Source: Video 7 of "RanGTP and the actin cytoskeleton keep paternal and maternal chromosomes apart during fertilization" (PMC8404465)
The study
The authors film mouse eggs during in vitro fertilization, following the chromosomes brought by the sperm and those of the egg, which is arrested in meiosis II until fertilization. They ask what controls where the two sets of chromosomes lie in the cell.

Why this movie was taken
To see F-actin together with the chromosomes in a live egg with no inhibitor. The egg was injected with mRNA for 3mEGFP_UtrCH, which reports F-actin, and mCherry-MBD-NLS, which binds DNA and labels maternal and paternal chromosomes. Chromosomes appear to be cyan and F-actin grey/white; the paper does not state the colours. A hole was made in the zona pellucida before sperm were added. Single panel, maximum-intensity Z projection, confocal, one frame every 3 min; the printed clock runs from -24 to 180 min. The video caption says time is relative to the start of imaging, but the matching figure legend says anaphase onset, which fits the negative start. No scale bar is visible.

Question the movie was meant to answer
How is F-actin distributed in the egg over time, and how does this relate to the positions of the maternal and paternal chromosomes?

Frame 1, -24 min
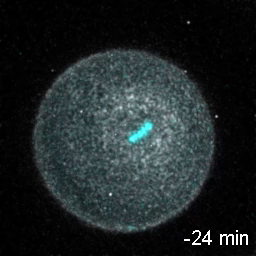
The egg is still in metaphase II, its maternal chromosomes aligned in one compact plate, seen edge-on as a short MBD-labelled bar. From other work, cytostatic factor holds this arrest by restraining the APC/C. A fusing sperm delivers PLCζ, triggering calcium oscillations that release the brake, so sister chromatids separate and one set leaves in the second polar body. The spindle normally lies just beneath the cortex, where Ran-GTP around the chromatin promotes Arp2/3-dependent assembly of a thick actin cap, and actin-driven cytoplasmic flow helps hold the spindle there.

UtrCH reports F-actin as a thin cortical rim and a fine mesh across the cell, with a broad, brighter zone around the plate. That zone is probably the cap viewed face-on: in a Z projection, a plate near the upper or lower surface would look central, so its position here does not show that the spindle is deep inside.

No paternal chromosome mass can be identified with confidence; a faint MBD patch at the cortex far from the plate might be sperm DNA, but one frame cannot settle it. The clock places anaphase 24 min ahead, so sperm fusion may already have occurred. The experiment asks how F-actin reorganises as the egg exits meiosis, and whether this relates to where each parental chromosome set sits, since sperm DNA too close to the maternal spindle could risk being lost into the polar body.

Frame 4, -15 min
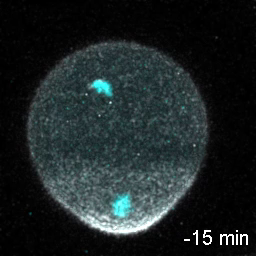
The whole egg appears to have rolled over, so this view mainly exposes an existing arrangement. The maternal chromosomes now lie just beneath a dense, UtrCH-rich actin cap where the surface bulges slightly, confirming that the earlier bright zone was this cap seen face-on. Plate and cap shifted together, fitting rotation; the cap's brightness in profile need not mean new actin assembly. The plate looks broader because it is seen from another angle, and no separated sister sets are visible, consistent with continued metaphase II.

A second, crescent-shaped DNA mass lies far from the cap, where F-actin is sparse. It is probably sperm chromatin already inside, because MBD made by the egg should reach sperm DNA only after fusion. The earlier faint patch may be this same DNA: it crossed the egg opposite to the plate, as an object on the far side would, then brightened, probably as it entered the imaged depth. Sperm DNA thus starts well away from the polar-body site.

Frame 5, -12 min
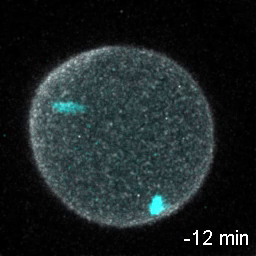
The egg has probably rolled again, so the two chromosome sets have swapped sides of the view without trading places in the cell. The narrow bar now near the UtrCH-brighter cortex is most likely the maternal metaphase plate: it looks like the edge-on plate of the first frame and is still a single unit, with no sign of anaphase. The compact, brighter mass beneath the opposite, actin-thin cortex is then the sperm DNA. Rotation explains both moves and the shifted cap more simply than the cap dissolving within 3 min, though no intermediate frame tracks the two masses.

The dimmer plate and cap may simply lie deeper, so neither need mean DNA or actin loss. Across the turn, the sperm DNA stays far from the plate. It lies close to the membrane yet has no obvious cap of its own. Perhaps its chromatin, still compact, generates too little Ran-GTP to drive strong cortical actin assembly.

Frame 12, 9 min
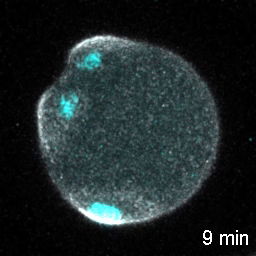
The egg has left metaphase II: cohesin holding the sister chromatids has presumably been cleaved by APC/C-activated separase. The bar splits, confirming it as the maternal plate. It broadens by 0 min, forms two sets by 3 min, and these spread further by 9 min. Their axis runs roughly along the cortex, so neither set is yet clearly committed to the polar body. Each lies beneath a UtrCH-rich bulge, separated by an actin-poorer indentation that deepens as they part. Chromatin-derived Ran-GTP probably sustains the two caps, while central-spindle RhoA and myosin II may drive the furrow; neither is imaged. In other work, spindle rotation later sends one set outward.

The sperm DNA, still far from the maternal sets, appears larger, probably decondensing, and cortical F-actin thickens over it, strongly by 6–9 min. This looks like an early fertilization cone. The earlier absence of a cap was thus temporary, and its appearance as the DNA expands fits increasing Ran-GTP signalling without proving it.

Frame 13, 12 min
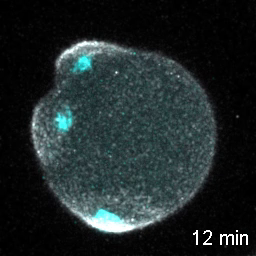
The egg is in late anaphase II, and the spindle is probably still elongating (anaphase B): the two maternal sets move about a fifth farther apart in projection, and each gathers into a tighter cluster. Their axis still lies roughly along the cortex, with the actin-poor indentation between them, so the spindle has not visibly rotated. Asymmetry may be starting, though. One set sits under a more protruding bulge with a thick UtrCH-rich rim, while the cortex over its sister is dimmer, above a diffuse mesh. That first set may be the future polar-body set, but a slight turn of the egg could exaggerate the difference.

At the sperm DNA, cortical F-actin keeps building: the bright layer thickens by about a third, its area grows by about half, and the surface pushes outward, supporting a growing fertilization cone. Arp2/3-driven assembly downstream of Ran-GTP is a plausible cause. The DNA looks smaller mainly because the intense F-actin signal overlaps its cortical side, so this need not mean recondensation. It remains at the membrane, far from both maternal sets.

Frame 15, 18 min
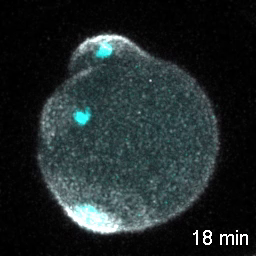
The egg has now committed one maternal set to the second polar body, as the 12 min asymmetry suggested. The spindle appears to be rotating: the whole egg turns slightly, carrying the sperm DNA with it, but relative to the cell one set moves outward into the bulge while its sister moves inward. The sets also separate further, mostly after 15 min, and become more compact.

The bulge becomes a rounded bud with a dense UtrCH-rich cap. Over the retained set, the cortex flattens and its F-actin fades to a diffuse mesh, probably because retreating chromatin delivers less Ran-GTP there. The furrow cuts in from one side, and by 18 min an F-actin-lined boundary runs partway beneath the bud. The opposite side is only a shoulder, so cytokinesis looks incomplete.

The fertilization cone persists far from the bud. F-actin now overlaps much of the sperm DNA, through inward thickening or because the cone tilts in projection.

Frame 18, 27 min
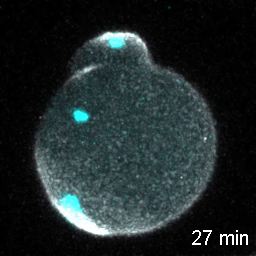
The egg is pinching off the second polar body more completely. The furrow, earlier deep on one side only, now cuts in from the other as well: the shoulder becomes a clear notch by 24 min, presumably through actomyosin contraction. The F-actin-lined boundary brightens on the first side, but no continuous boundary crosses the neck, so cytokinesis still appears incomplete. The polar-body set moves against its UtrCH-rich cap and flattens there, widening the gap to its sister. The retained set stays compact, with no visible pronucleus. Over it, the cortical F-actin patch persists to 21 min and is largely gone by 24 min, supporting loss of its chromatin-linked cap.

Far from the bud, the sperm DNA emerges from the overlapping F-actin and by 27 min sits toward one end of a thinner, smoother crescent. The cone may be flattening as DNA and actin begin to uncouple, but part of this may be rotation changing the viewing angle. The DNA remains cortical, so inward migration has not clearly begun.

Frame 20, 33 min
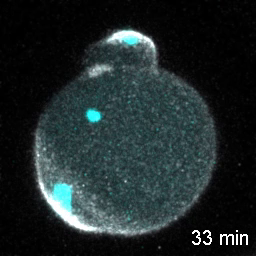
The egg keeps constricting the neck of the second polar body: the bud narrows at its base by about a tenth while its UtrCH-rich cap becomes denser and more sharply domed around the flattened maternal set. On the side where the furrow first cut in, the F-actin band shortens and broadens into a patch, perhaps as actomyosin gathers there or as an oblique part of the ring turns into view. F-actin is still not continuous across the neck, so abscission cannot be inferred. The retained set rounds up but stays small, with no visible pronucleus, and its distance from its sister barely changes.

The egg turns slightly, which explains most of the movement of all three DNA masses. The sperm DNA becomes more exposed as its bright F-actin crescent thins, supporting cone flattening, while a diffuse F-actin mesh becomes clearer on its cytoplasmic side. This could be cortical actin loosening inward or new assembly around the chromatin. The DNA remains cortical, so the mesh has not visibly moved it inward.

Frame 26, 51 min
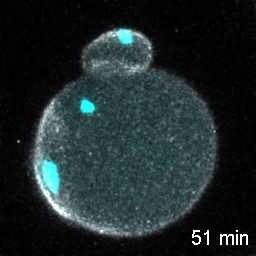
The egg is finishing the main ingression of second polar-body cytokinesis. The F-actin patch at the first furrow holds until about 42 min, then spreads and weakens while UtrCH signal extends along the polar body's base, giving it an almost continuous cortical outline by 51 min. The actomyosin ring has probably closed nearly completely, though a thin midbody bridge could persist, so abscission remains unproven. The dense cap thins from about 42 min and the polar-body DNA becomes rounder, as expected if chromatin-driven actin assembly declines.

The fertilization cone changes abruptly, not steadily. Its F-actin crescent, nearly stable to 42 min, loses about half its bright area by 48 min and starts to recover at 51 min. At 45–48 min the cortex on the opposite side gains about a fifth in UtrCH signal, then falls back, so the egg passes through a brief, egg-wide redistribution of cortical F-actin. A calcium transient acting on actomyosin is a plausible trigger; calcium is not imaged. The sperm DNA, exposed as an elongated mass, shifts along the cortex toward the polar-body side, partly through egg rotation, without clearly moving inward.

The retained set stays compact. By 51 min a patch of F-actin appears at the cortex nearest it, which had been bare, perhaps the start of a new cap.

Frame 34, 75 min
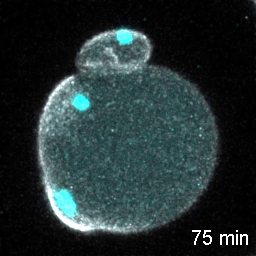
The egg is rebuilding an F-actin cap over the retained maternal chromosomes while the fertilization cone pulses. UtrCH signal at the maternal cortex, low until about 42 min, spreads to the polar body's edge by 57 min as a mesh reaching toward the maternal set, and its rim becomes dense by 75 min. As the DNA lies about a sixth of the egg's diameter deep, Ran-GTP could still reach this cortex.

Over the sperm DNA, F-actin thickens and the surface bulges by 60–63 min, both relax at 66 min, and both return by 72–75 min with a sharp shoulder. The opposite cortex brightens by about a fifth at 66–69 min, just as the cone relaxes, repeating the redistribution about 20 min after the one at 45–48 min. This fits the pulsing cones described in other mouse eggs, where calcium oscillations drive actomyosin contractions; calcium is not imaged.

After 60 min the sperm DNA and its actin cap shift together along the cortex, away from the polar body and the new maternal cap. The polar body barely moves, so simple in-plane rotation is not enough; cortical flow or an out-of-plane turn is possible. The DNA still has not moved inward.

Both maternal sets become rounder and slightly larger, perhaps early decondensation. The polar body gains an F-actin strand extending inward from its base, possibly a membrane fold or furrow remnant.

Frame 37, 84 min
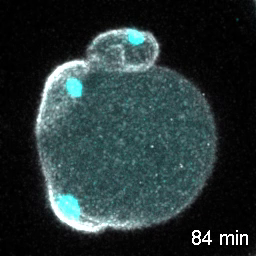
The egg now turns the rebuilt maternal cap into a bulge. UtrCH signal along that cortex, already dense at 75 min, keeps strengthening, and by 81–84 min the surface swells beside the polar body, leaving a sharp cleft between them. The maternal set shifts outward by almost a tenth of the egg's width and elongates slightly. Its distance to the membrane barely changes, however, because chromosomes and cortex advance together. The bare cortex seen from 24 min was therefore temporary. Renewed Ran-GTP signalling could drive actin assembly here, with actin-driven flow carrying the chromatin.

The fertilization cone enlarges too: its shoulder spreads further along the cortex, while the sperm DNA becomes rounder and stays beneath the cap. The cortex between the bulges flattens, so a shared actomyosin contraction pushing cytoplasm into both is plausible; myosin II is not imaged. The two parental sets remain far apart beneath separate caps, with no recognisable pronuclei. The polar body is displaced slightly away from the new bulge, perhaps pushed by it.

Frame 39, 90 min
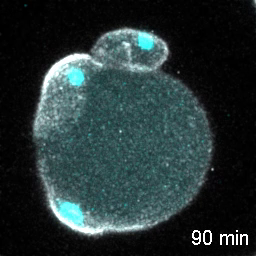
The egg undergoes another brief, egg-wide redistribution of cortical F-actin, about 20 min after the last. At 87 min UtrCH signal over the cortex away from the chromosomes rises by about a quarter, the strongest pulse so far, while the fertilization cone's sharp shoulder smooths and its actin weakens. By 90 min the wider cortex has dimmed and the cone's crescent is recovering. A calcium transient is a plausible trigger, though calcium is not imaged. The sperm DNA lengthens along the cortex without moving inward.

The retained maternal set's cap keeps its F-actin through the pulse. Its bulge rises further beside the polar body, and by 90 min the dense UtrCH cap curls into the deepening cleft. Beneath it a diffuse F-actin mesh ends abruptly at the actin-poorer cytoplasm, perhaps from new assembly or cortical actin drawn inward by flow. The maternal set becomes rounder and moves outward with the bulge, slightly more than its surface does, so it ends a little closer to the cap. Actin-driven flow could carry it, but a small turn cannot be excluded.

The two caps thus respond differently to an event shared by the whole egg, which points to local control on top of it. The polar body shifts further from the growing bulge and keeps its internal F-actin strand.

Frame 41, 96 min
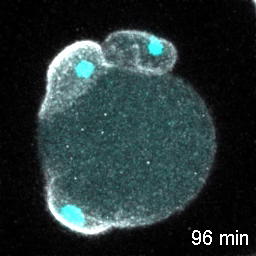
The egg is squeezing both actin-rich bulges into sharper protrusions, probably through actomyosin contraction (myosin II is not imaged). Over the retained maternal chromosomes, the UtrCH cap thickens by 93 min, then the flank away from the polar body pinches inward. The F-actin mesh draws back from the neighbouring cytoplasm and concentrates inside the narrower bulge, with a sharp oblique edge at its base. The base stays broad, with no cortical line across it, so this is not a second cleavage.

The maternal set moves outward, but the cap advances further, so the gap between them widens by roughly a quarter. This weakens the earlier suggestion that flow was bringing the chromosomes closer to the cap.

The fertilization cone also re-forms, indenting at both edges by 96 min over nearly stationary sperm DNA, while the cortex away from the chromosomes returns to its thin baseline. Its relaxation at 87 min was therefore brief, and a shared contraction with local differences in timing is plausible. The polar body is displaced further from the maternal bulge; neither parental set forms a recognisable pronucleus.

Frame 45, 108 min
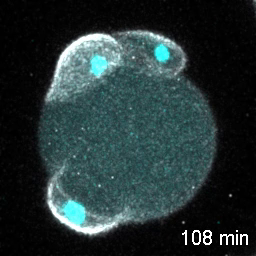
The egg is letting its maternal bulge relax while the retained maternal chromosomes uncouple further from the actin cap. The pinch on the bulge's flank persists to 102 min, then eases, leaving a broader dome with a thinner UtrCH cap by 108 min, as expected if actomyosin tension there falls. The maternal DNA slides toward the polar-body side and reaches the inner edge of the F-actin mesh, tapering toward the cytoplasm from 105 min. It may be starting to leave the cap, perhaps pulled or carried by flow, but its inward shift relative to the egg is small and a turn could contribute.

The bulge rolls over the polar body, which flattens, shifts away and loses its clear basal line and internal strand, partly through projected overlap.

The fertilization cone instead stays contracted: its edges fold deeper, with F-actin arcs running inward from both shoulders, probably a constricted collar seen obliquely. The sperm DNA barely moves, so the bulges are again out of step. No pronucleus is recognisable.

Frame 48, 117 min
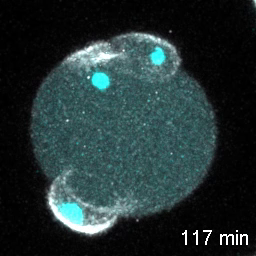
The egg is now collapsing its maternal bulge, and the retained maternal chromosomes leave the actin-rich zone, supporting the earlier hint of uncoupling. The bulge stays broad at 111 min, then flattens as its cap thins and the neighbouring cortex rounds out, as expected if cortical tension falls and cytoplasm returns to the main body. The F-actin mesh shrinks to a dense patch and strand beside the polar body, perhaps by contraction or folding of the collapsing cortex. The chromosomes move inward mainly after 114 min, further than the surface retreats, and become a smooth, round mass in actin-poor cytoplasm. The polar-body DNA barely moves, so a whole-egg turn is an insufficient explanation. Actin flow or contraction behind the DNA could push it, or microtubules pull it. Its rounding fits early pronuclear formation without proving it.

The fertilization cone briefly relaxes at one shoulder at 111 min, then tightens again. F-actin forms a nearly continuous arc across its base, more likely a constricted collar than cleavage. The sperm DNA remains cortical, so the parental sets detach on different schedules.

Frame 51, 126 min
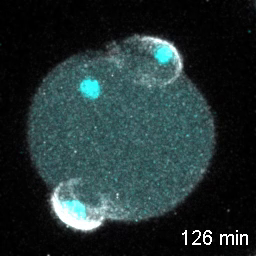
The egg has dismantled the actin cap left behind by its maternal chromosomes, while F-actin strengthens over the two DNA masses still near a membrane. The dense patch beside the polar body fades mostly by 120 min and is nearly gone by 123 min, leaving a smooth, thin cortex. The chromosomes enlarge slightly and drift away from the polar body, with little further inward movement once the egg's own shift is considered. Loss of nearby Ran-GTP signalling could explain the disassembly, and their swelling fits early pronuclear formation, though no nuclear envelope is labelled.

Within the polar body, the DNA moves against the outer cortex and UtrCH thickens over it by 126 min, consistent with renewed chromatin-linked actin assembly.

The fertilization cone narrows as one shoulder draws in, and its cap becomes much denser, probably through contraction. The F-actin arc across its base breaks up, supporting a changing collar rather than cleavage. The sperm DNA remains cortical; F-actin overlap makes it look smaller.

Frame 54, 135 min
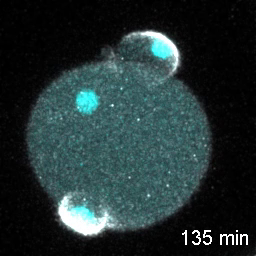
The egg is rounding up while its retained maternal chromosomes continue to expand into what is probably an early pronucleus. The maternal DNA mass widens by about a tenth, becomes rounder and looks grainier, as expected for chromatin decondensing. The cortex over it stays thin and smooth, so its F-actin cap has not returned. It gains little depth beneath that cortex: a small turn and drift of the egg explain most of its movement.

The polar body rises steadily clear of the egg, exposing actin-poor cytoplasm above a distinct boundary. Its earlier flattening and lost base line were thus largely projected overlap, although the egg's rounding may also push it outward. F-actin remains thick where its DNA lies against the cortex.

At the fertilization cone, the F-actin arc on the cytoplasmic side closes into a near-ring by 132 min, then opens again as the cap becomes denser. This supports a contractile collar that keeps remodelling. The sperm DNA stays trapped at the cortex, out of step with the maternal set.

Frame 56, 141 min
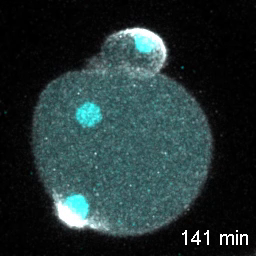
The egg is now collapsing its fertilization cone, and the sperm DNA begins to emerge from the actin cap, much as the maternal set did about 25 min earlier. By 138 min the F-actin arms curling inward at both shoulders shrink away. By 141 min the bulge has flattened and the UtrCH cap is shorter and confined to the cortical side, with only wisps along the neighbouring cortex. The sperm DNA becomes round and exposed on its cytoplasmic side, probably an early pronucleus. It lies farther inward, but most of this shift matches the cone's retraction, and it still touches the cap, so detachment is incomplete. Cortical relaxation and falling Ran-GTP signalling are plausible causes.

The maternal mass widens by another tenth and stays round and grainy, supporting pronuclear formation. The two parental masses come about a sixth closer in projection; cone retraction explains part of this, but the polar body and cone also shift toward the same side, so an out-of-plane turn probably contributes. The polar-body DNA stays pressed against its F-actin-rich cortex.

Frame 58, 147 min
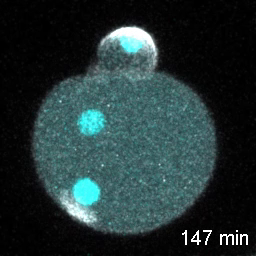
The flattening fertilization cone now carries the sperm DNA inward and begins to free it, about half an hour after the maternal set left its own cap. The cap thins modestly by 144 min, then fades sharply by 147 min to a diffuse F-actin patch along a smooth, rounded cortex. The polar-body cap stays bright, so bleaching does not explain this loss.

The sperm DNA becomes a complete, smooth disc and moves inward by almost a tenth of the egg's diameter. Most of that matches the retreat of the surface, so its centre ends only about an eighth farther from the membrane, and it still borders the fading patch. This agrees with other mouse zygotes, where the flattening cone moves the male pronucleus inward and actin nucleated by Spire and Formin-2 speeds its detachment (PMC7864974); neither protein is imaged here.

The maternal mass enlarges slightly and also drifts inward, bringing the parental sets about a quarter closer in projection, though a small turn may contribute. The maternal DNA looks patchier, with darker gaps, whereas the sperm DNA stays bright and even, perhaps still denser or more methylated. Both are probably early pronuclei. The polar body rounds up, its DNA still beneath dense F-actin.

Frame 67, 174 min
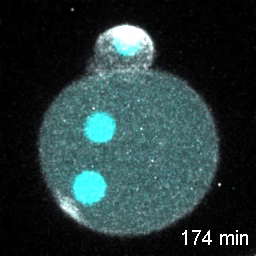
The egg is now growing two pronuclei. The maternal DNA widens by a fifth to a quarter and the sperm DNA by about a quarter; the paternal mass stays the larger, as is typical of mouse zygotes. The maternal mass also loses its grainy look and is almost evenly bright by 162 min. Nuclear import of the NLS-tagged MBD probe behind a sealed envelope would explain this, so the earlier parental difference was probably timing or depth rather than lasting methylation, although signal saturation may hide texture.

The sperm DNA moves slowly inward, opening a thin gap from its F-actin patch by 174 min. That patch shrinks along the cortex but persists, so cap disassembly outlasts detachment. Enclosing the chromatin may weaken Ran-GTP signalling to the cortex. Both pronuclei shift slightly toward the interior, coming about an eighth closer in projection, perhaps drawn by microtubules, which slowly move both pronuclei in a dynein-dependent way in other mouse zygotes (PMC7864974).

The polar body does the opposite: F-actin thickens over its still-cortical DNA and overlaps it, consistent with continued chromatin-linked assembly.

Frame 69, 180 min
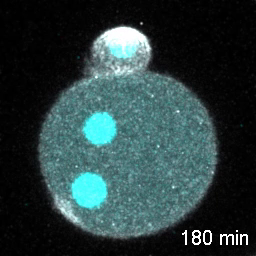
The egg, now a zygote, keeps inflating both pronuclei but does not bring them any closer. Each widens by about 5%, as expected when nuclei import protein and chromatin decondenses. Their centres stay about a third of the egg's diameter apart, and their small shifts largely match movement of the whole egg. Their earlier inward drift has therefore paused or become too slow to resolve in 6 min.

The old fertilization-cone patch loses more UtrCH signal beside the detached sperm pronucleus, while the polar body keeps a dense F-actin cap over its cortical DNA and gains filaments near its base. Reduced chromatin signalling from the enclosed pronuclei could explain this contrast, but Ran-GTP is not imaged.

Across the movie, F-actin caps build over DNA near the cortex, although the sperm DNA first lay there without an obvious one. The caps accompany the parental sets while they stay apart near the membrane, then disappear around their release. Without inhibition, this association does not establish that actin holds them there.

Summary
The egg exits meiosis II while chromatin and nearby cortical F-actin change together. In other work, Ran-GTP around chromatin drives Arp2/3-dependent actin assembly; neither is imaged here. From -24 to -12 min, the maternal plate lies beneath an actin cap, while probable sperm DNA sits far away at an actin-thin cortex. The maternal sets separate by 3 min as F-actin thickens over the sperm DNA, building a fertilization cone by 12 min. By 18 min one maternal set enters the polar body bud, whose furrow closes nearly completely by 51 min.

The retained set's cortical actin is largely gone by 24 min, but a second cap starts at about 51 min, is well developed by 57–63 min, bulges out at 81–84 min and collapses by 117–123 min as this DNA leaves the actin-rich zone. The cone waxes and wanes: it weakens at 45–48, 66 and 87 min, each time as the rest of the cortex briefly gains F-actin. It flattens at 141–147 min, carrying the sperm DNA inward. Both masses expand into probable pronuclei, drift inward to 174 min, and remain well apart at 180 min.

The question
The movie answers the distribution part clearly and the relation to position partly. F-actin concentrates in local caps near cortical chromosomes (18, 84 and 126 min), although sperm DNA lacked an obvious cap at -12 min; the remaining cortex stays thin apart from brief pulses. Each parental set moves inward as its own cap declines: maternal around 117 min, paternal around 147 min, the latter mostly with the flattening cone. By 180 min both lie in the cytoplasm, with only an actin patch near the sperm pronucleus.

Without inhibition, this movie cannot show whether actin holds or moves chromosomes, and projection hides depth. In another movie of the study, an egg treated with the actin inhibitor latrunculin B keeps its sperm DNA against the maternal chromosomes, extrudes no polar body and forms its nuclei near the cortex, whereas the DMSO egg does not. That supports a role for actin, but it is one egg per treatment and the sperm DNA started in different places.

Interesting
1. Cortical F-actin pulses across the egg at 6 and 27 min (about a tenth) and at 45–48, 66–69 and 87 min (a fifth to a quarter), roughly every 20 min. The MBD signal does not pulse, so a change in illumination is unlikely. Calcium oscillations acting on actomyosin could drive them. The rhythm is clear in this egg; its cause is a guess. Test by imaging calcium and myosin II together with UtrCH, and by buffering calcium.

2. The maternal cap returns about half an hour after it fades, and the parental sets then leave their caps about 30 min apart in shared cytoplasm. This suggests local control, perhaps by chromatin signalling that ends as each nuclear envelope forms. In two other eggs of the study, one untreated and one DMSO-treated, the retained set stays clear of the membrane, and in the untreated egg the sets swell within about 5 min of each other, so both features may be peculiar to this egg. Test with nuclear-envelope and Ran-GTP reporters across many eggs.

3. The polar body's cap thins after 42 min, then rebuilds by 126 min and becomes dense by 180 min while the egg dismantles its own caps. Separation may let its chromatin keep signalling, or actin may gather through stress or contraction. The contrast is strong, although rising UtrCH signal, up by about two thirds in the cytoplasm between 9 and 180 min, and overlap may exaggerate it. Test by imaging Ran-GTP and actin turnover, and by laser-ablating polar-body chromatin.

